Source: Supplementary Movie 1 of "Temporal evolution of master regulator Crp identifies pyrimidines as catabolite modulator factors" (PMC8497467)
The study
The authors follow ageing Escherichia coli colonies that cannot make the signalling molecule cAMP (cya mutants), to study how mutations arise in structured, slow- or non-growing populations. cAMP normally binds the transcription factor Crp, which switches on genes for using sugars such as maltose.

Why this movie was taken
It illustrates the colony-ageing assay used in the study. A cya crpA144E strain (no cAMP synthesis; alanine 144 of Crp changed to glutamate) was plated on MacConkey agar with maltose. After initial colonies had formed, two single colonies were photographed from the bottom of the plate every 6 min over five days. Single panel, 640 x 480 pixels, colour; no fluorescent marker. The medium contains a pH indicator: red reports acid made by fermentation of maltose, while non-fermenting cells look white. No clock or scale bar is printed. The file has about 454 distinct frames, fewer than five days at 6 min would give, so the exact time per frame is unsure.

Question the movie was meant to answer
During prolonged incubation, do the size, outline and colour of the two colonies change, and if so, when and where?

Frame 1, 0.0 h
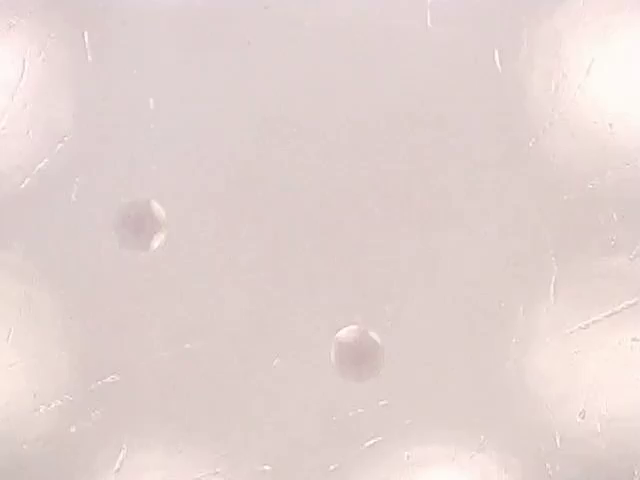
Each of the two colonies is a dense, probably clonal population of *E. coli* growing on MacConkey agar, a medium whose peptones can feed cells that do not use the maltose. Normally cAMP binds Crp, and the complex turns on the maltose regulon, partly through the activator MalT, so that cells import and ferment the sugar. The acid they excrete then turns the pH indicator red. These cells lack cAMP, so maltose use depends on how well the A144E form of Crp works without it; in other work, some substitutions around this position make Crp partly cAMP-independent. As the colonies age, nutrients should run low and division should slow. Mutants that reach an unused resource could then outgrow their neighbours, perhaps as local outgrowths or a patch of altered colour.

At the start, both founder populations are already established as compact, nearly circular colonies of similar size, consistent with even expansion around their edges. They are well separated on the agar, so any early change can be assigned to one population. Both are pale with only a faint pinkish-grey tone and no clear red, so strong maltose fermentation is not evident yet. Neither has a visible outgrowth; the bright crescents at their margins are lamp glare, not sectors of different cells.

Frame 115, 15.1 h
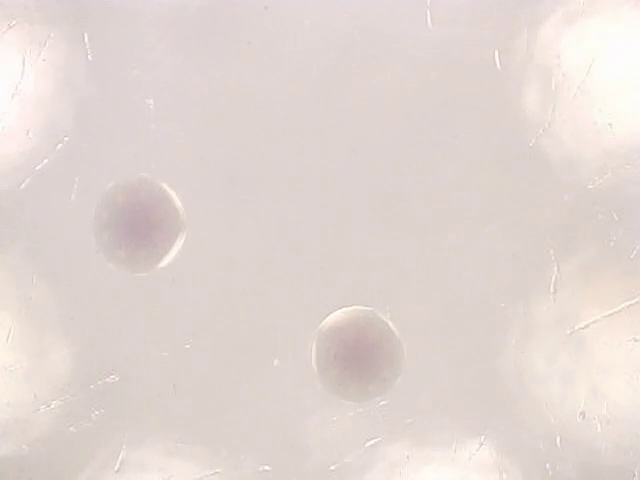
Both populations are still growing, most likely on peptides and amino acids from the peptones, with no sign of strong maltose fermentation. Each colony widens about 1.7-fold, so its footprint roughly triples. The diameter increases by fairly even steps, slightly smaller toward the end, rather than exponentially. This fits what is known from other bacterial colonies: cells near the rim reach fresh agar and divide fastest, while those inside are limited by nutrient and oxygen diffusion. The gentle slowing probably reflects early local depletion.

The two colonies keep similar sizes and smooth, nearly circular outlines, so no faster-growing lineage has yet broken through either edge. Their centres become duskier and faintly mauve while the rims stay paler. The oldest, thickest part of the colony probably holds more cells and bound dye; weak acid production there is possible, but the change is graded and concentric in both, unlike a mutant patch. The agar's loss of pink could reflect alkaline products of amino-acid breakdown, but it is field-wide and may be camera colour drift.

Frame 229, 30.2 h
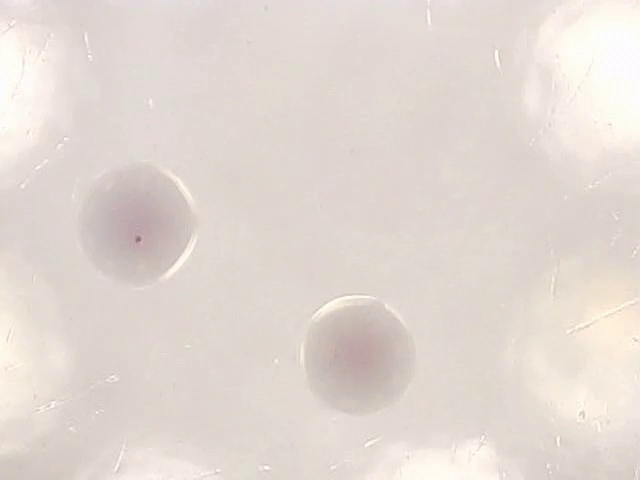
A small group of cells inside one colony has probably begun fermenting maltose. A sharp, dark indicator spot, barely discernible at 25 h, becomes clear at about 26 h in the upper-left colony, slightly off-centre in the older interior, and is larger and darker by 30.2 h. Growth from a point, unlike the graded dusky core, suggests a mutant clone expanding on sugar its neighbours cannot use well, with its acid concentrating the dye locally. In other work, this same Crp substitution in a cAMP-less strain allowed mannitol but not maltose fermentation, and maltose-positive papillae carried further changes, for example in *crp*, *cmk* or *malT* (PMC5431349, where the residue is numbered 145). Which change acted here cannot be seen. A dye or bile-salt deposit remains possible; continued enlargement would argue for a clone.

The parental cells are still spreading, but more slowly: diameters rise only about 20–30%, against 1.7-fold before, consistent with nutrient depletion. Both outlines remain smooth, and the other colony has no comparable spot, only its diffuse core, so the event is local rather than a shared response to ageing.

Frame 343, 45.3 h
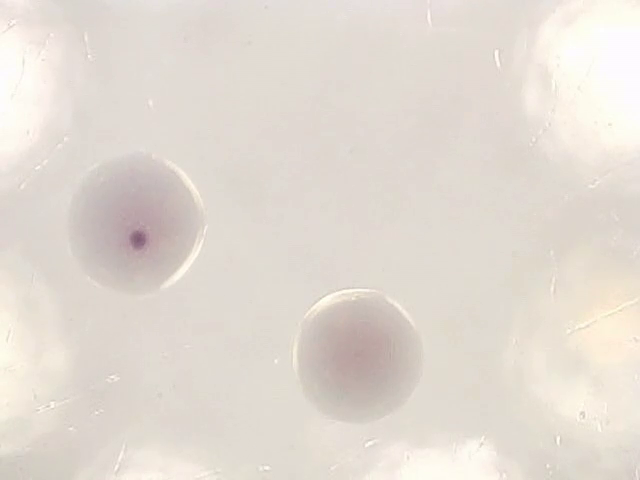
The fermenting cells keep multiplying inside the upper-left colony, which strengthens the mutant-clone reading and makes an inert dye deposit less likely. Their dark patch widens about 2.5- to 3-fold from the same off-centre point, by fairly even steps, while the host colony widens only about 15%. The clone is therefore probably growing on maltose in an interior where parental cells have little left to use, forming a papilla. Its edge still advances more slowly than the host's rim, at roughly half to two-thirds of the speed, so the parents have not stopped where they meet fresh agar. Near-linear widening suggests that mainly the clone's outer cells divide, limited by diffusion of sugar and oxygen, although spreading acid and dye could exaggerate its size. A faint pink fringe fits acid leaking into adjacent parental cells. From below, any raised growth cannot be judged.

The patch stays compact and well inside the rim, so the mutants are not spreading through the whole colony, and its outer outline remains smooth. The other colony enlarges slightly less, by about 12%, and keeps only its diffuse core, showing that age and shared medium alone have not triggered fermentation there.

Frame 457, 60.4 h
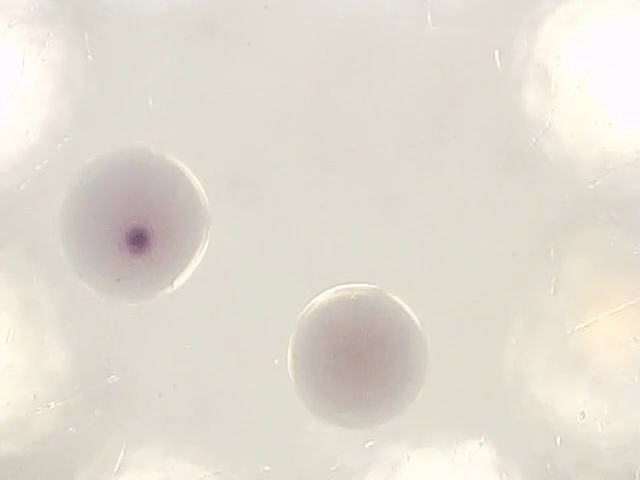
The maltose-fermenting clone is still expanding inside the upper-left colony, but more slowly than before. Its dark patch widens about 1.4-fold from the same point, gaining roughly two-thirds of the width it added in the previous interval, probably as sugar or oxygen reaching the buried cells becomes limiting. It also becomes rounder, with a dense core and a softer surround. The core probably holds the thickest mass of fermenting cells. The surround could be the clone's thinner, growing margin or acid and dye diffusing into parental cells; colour alone cannot separate these.

Both parental populations still widen by roughly 10%, with smooth outlines, so their rim cells are still advancing, probably on residual peptones, though their speed keeps falling.

A tiny dark speck near the upper-left colony's lower rim appears only at about 60 h. It may be a second fermenting clone, but debris is equally possible until it grows. The other colony still shows only its diffuse core, consistent with rare, independent mutations.

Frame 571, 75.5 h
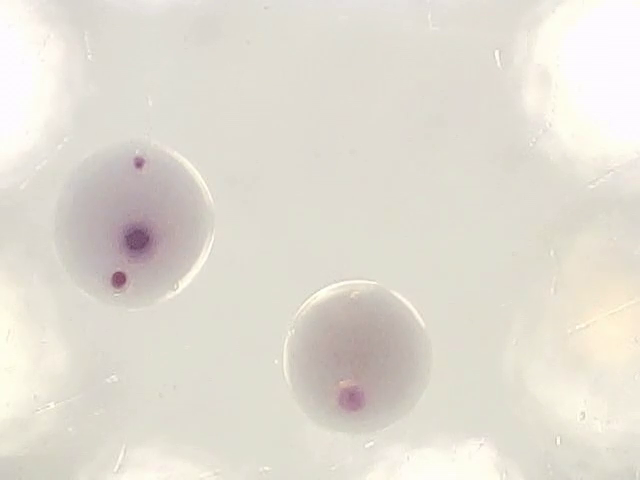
Fermenting clones are now emerging repeatedly, in both colonies. The speck near the upper-left colony's lower rim enlarges steadily from its fixed position, so debris is now unlikely. A third focus appears near the opposite rim at about 67 h and also grows. At almost the same time, the other colony gains its first focus, so its earlier lack of fermentation was a delay. Separate sites and staggered starts favour independent mutations over spread from the first clone, although each mutation must predate its visible patch.

The new foci lie outside the oldest centre, so ageing cells in younger zones can also give rise to mutants. The other colony's clone soon becomes broader but paler and more diffuse than the older lower-rim clone. It may lie farther from the agar, or carry a different mutation. A new glint beside it suggests a raised papilla bending light.

The first clone's dense core widens a further 1.2- to 1.4-fold and becomes more sharply bounded, so its cells still have something to grow on. Parental rims advance only about 5–8% in diameter, keeping smooth outlines.

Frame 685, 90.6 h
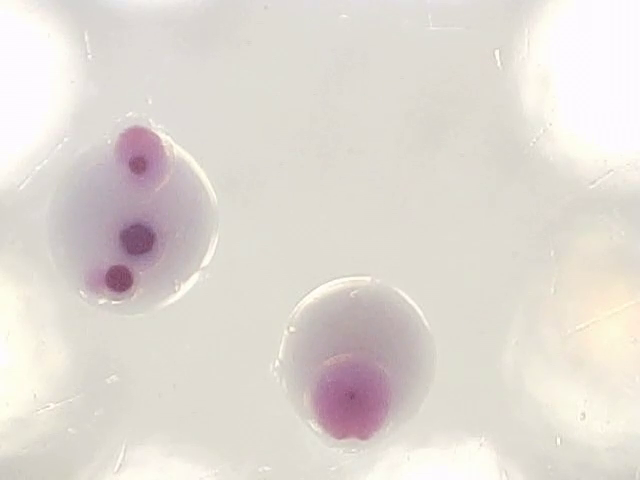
The maltose-fermenting clones are now outgrowing their parents by a wide margin, and two reach fresh agar. In the lower-right colony, the pale clone widens nearly threefold at a steady pace and meets the nearby rim, where its front becomes scalloped and its clear margin just bulges beyond the outline by 90.6 h. In the upper-left colony, the clone by the upper rim sends out a pale lobe from about 80 h. A clear edge breaks the smooth outline first, at about 82 h, and the reddened cells follow past it at about 86 h, probably because fresh agar there supplies maltose and peptones.

The lobe dwarfs its small dark core, and glinting edges move outward with both broad clones. Their cells are therefore probably spreading as raised papillae over the parental layer, which may mute their colour from below. Different mutations could also contribute.

Each colony also starts a tiny, unreddened outgrowth at its rim at about 83–85 h, away from any red focus. In the lower-right colony it begins beside a surface mark that was there from the start, so a local flaw may have helped; the other has no such mark.

The lower-rim clone nearly doubles in width and gains a faint rimward fringe, while the central core widens about 1.2-fold. Parental colonies widen only about 6%.

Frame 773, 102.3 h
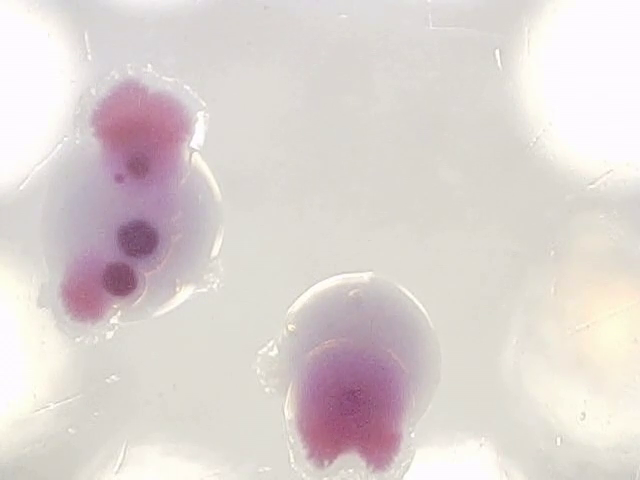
The mutant clones have shifted from growing within their parents to invading fresh agar. In the upper-left colony, the upper lobe roughly doubles in width and opens into a scalloped fan beyond the rim, its front advancing about ten times as fast as smooth parental edges. The lower-right clone also breaks out, as two lobes flanking a notch. Faster growth at the tips, where nutrients are less depleted, probably makes these fronts uneven. Colour is strongest outside the parental footprint, either because parental cells mute it elsewhere or because the newest, fastest-fermenting cells lie there. A clear, rough border ahead of the fronts may be thin new growth.

The lower-rim clone's fringe also becomes a red lobe, pushing past the edge at about 98–100 h. Its dense core widens by roughly a quarter and the central one by about 15%. A new focus appears beside the upper core at about 95 h and enlarges, so mutants are still emerging.

The two rough, unreddened rim outgrowths enlarge several-fold. They could be mutants using peptones, which would match the white, non-fermenting papillae seen on this medium in other *cya* colonies (PMC10882989), or fermenters too thin to show colour. Smooth parental edges advance about 4–9%, slightly faster per hour than before.

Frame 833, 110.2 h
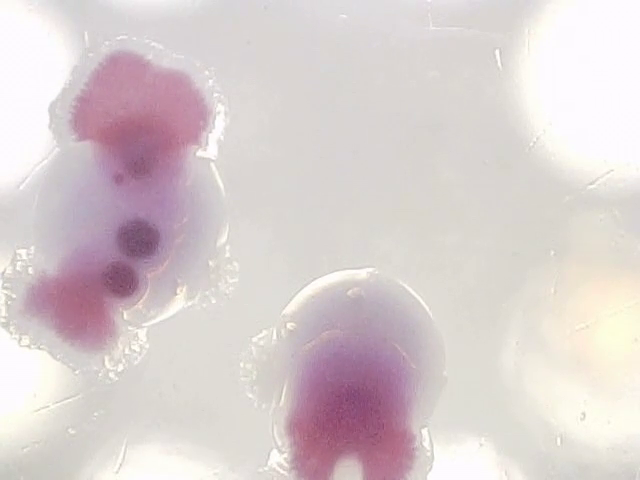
The clones that reached fresh agar now take most of the new ground, while those enclosed by parental cells have almost stopped widening. In the upper-left colony, the upper fan widens about 1.4-fold and the lower-rim lobe nearly doubles and branches, whereas the two dense cores and the newest focus barely enlarge. Access to maltose, peptones and oxygen probably sets this difference, though clone genotype may contribute.

A clear, rough border keeps moving outward ahead of the reddened fronts, supporting thin new growth in which dye and acid have yet to build up. The unreddened rim outgrowths also widen yet stay colourless, so peptone-using mutants become somewhat more plausible; thin fermenters remain possible.

Red deepens where the upper fan meets the parental rim, and a lilac haze strengthens between clones, probably from accumulating acid and dye. Muting by parental cells therefore cannot be the only thing setting colour. The lower-right lobes leave view.

The smooth parental edges speed up in both colonies, to about twice their rate before 90 h. Fermenting clones may be excreting products such as acetate, which feeds mutants in ageing colonies elsewhere (PMC4183559), but wetter agar or mutants along the rim would look the same.

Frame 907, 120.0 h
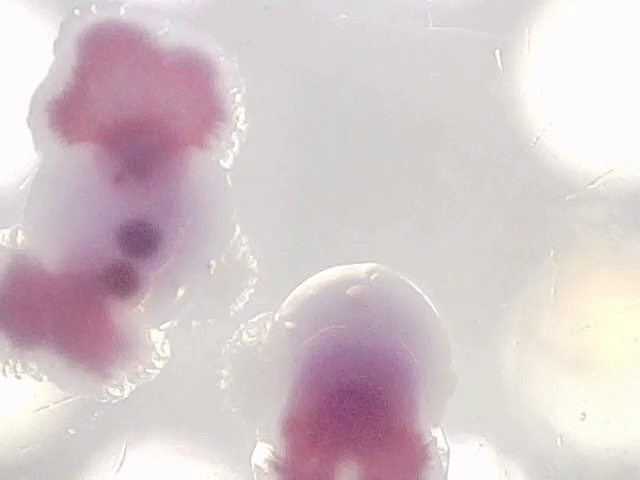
The escaped fermenting clones keep claiming fresh agar, while the two dense cores enclosed by parental cells do not measurably widen. In the upper-left colony, the upper fan widens about 1.3-fold, its front roughly a quarter slower than before, perhaps as the agar becomes depleted; the lower-rim lobe spreads until it leaves view. The fan's red front now occupies ground that was its clear border about 10 h earlier, so this border is probably young growth that reddens as cells and acid accumulate.

The unreddened rim outgrowths also widen, yet have stayed colourless for about 35 h, far longer than that lag. This favours mutants living mainly on peptones, as in the white papillae of other *cya* colonies, which could not efficiently ferment maltose (PMC8546631), although weak fermentation masked by alkaline products remains possible.

In the lower-right colony, the notch between the fermenting lobes shrinks and turns pinker as cells or their acid fill it. Haze spreads between clones and blurs the newest focus, so late small clones would now be hard to detect. Smooth parental edges keep advancing at their recently doubled rate, though still several times more slowly than the fan.

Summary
Without cAMP, these *E. coli* apparently cannot activate the maltose genes through Crp A144E well enough for visible fermentation; in other work the same substitution allowed mannitol but not maltose fermentation (PMC5431349, residue numbered 145). Both parental colonies stayed pale and spread as smooth discs, probably on peptones, widening just over twofold by 30 h and then more slowly. Around 26 h, a small group of cells in the upper-left colony began acidifying its surroundings. Its steady enlargement suggests a mutant clone that ferments maltose. Further foci appeared in that colony at about 60, 67 and 95 h, and in the lower-right colony at about 67 h, consistent with independent mutations.

From about 82–86 h, one clone bulged past its parental rim, and by 102 h three fermenting fronts had reached fresh agar. They then expanded as scalloped fans, while the enclosed dense cores stopped widening at about 105 h. Access to nutrients and oxygen probably sets this difference. Smooth parental rims slowed until about 90 h, then roughly doubled their speed by 102–110 h; cross-feeding by fermenters is one possible cause, wetter agar another. Mutation was inferred, not observed.

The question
Yes: size, outline and colour all change. Both colonies enlarge throughout, fastest before 30.2 h (0.0 against 30.2 h), with a late, smaller speed-up of the parental rims (90.6 against 110.2 h). Localised dark red foci appear inside the upper-left colony from about 26 h and inside the lower-right from about 67 h (30.2 and 75.5 h). Outlines stay essentially smooth until about 80–85 h, then fermenting lobes and unreddened outgrowths break the rims (90.6, 102.3 and 120.0 h). The movie answers this clearly for location and order, but only partly for timing, because hours come from uncertain frame spacing. Late haze hides small foci, and some lobes leave view. Genotype and mutation timing cannot be read from it.

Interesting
1. Each colony grows a rough, unreddened rim outgrowth from about 83–85 h (102.3 and 120.0 h). These cells may be mutants using peptones better, like the white papillae of other *cya* colonies (PMC10882989, PMC8546631), or weak fermenters whose acid is neutralised. One starts beside an old surface mark, so a local flaw could contribute. Confidence is high that they exist, low to moderate on cause. Test by isolating and sequencing them, then regrowing them on MacConkey with and without maltose.

2. A clear border precedes the red fronts, and the upper fan's red front occupies that ground about 10 h later. This probably reflects young growth before acid and dye build up, but non-fermenting cells could lead the front. Confidence is moderate. Test by sampling across the border and measuring local pH, or by mixing fluorescently tagged strains.

3. The upper clone's small core gives rise to a huge fan, while the central clone stays compact. Position may decide this, or the fan may carry a second mutation. Confidence is low to moderate. Test by sequencing core and fan separately, then seeding each genotype at the centre and rim of fresh parental colonies.

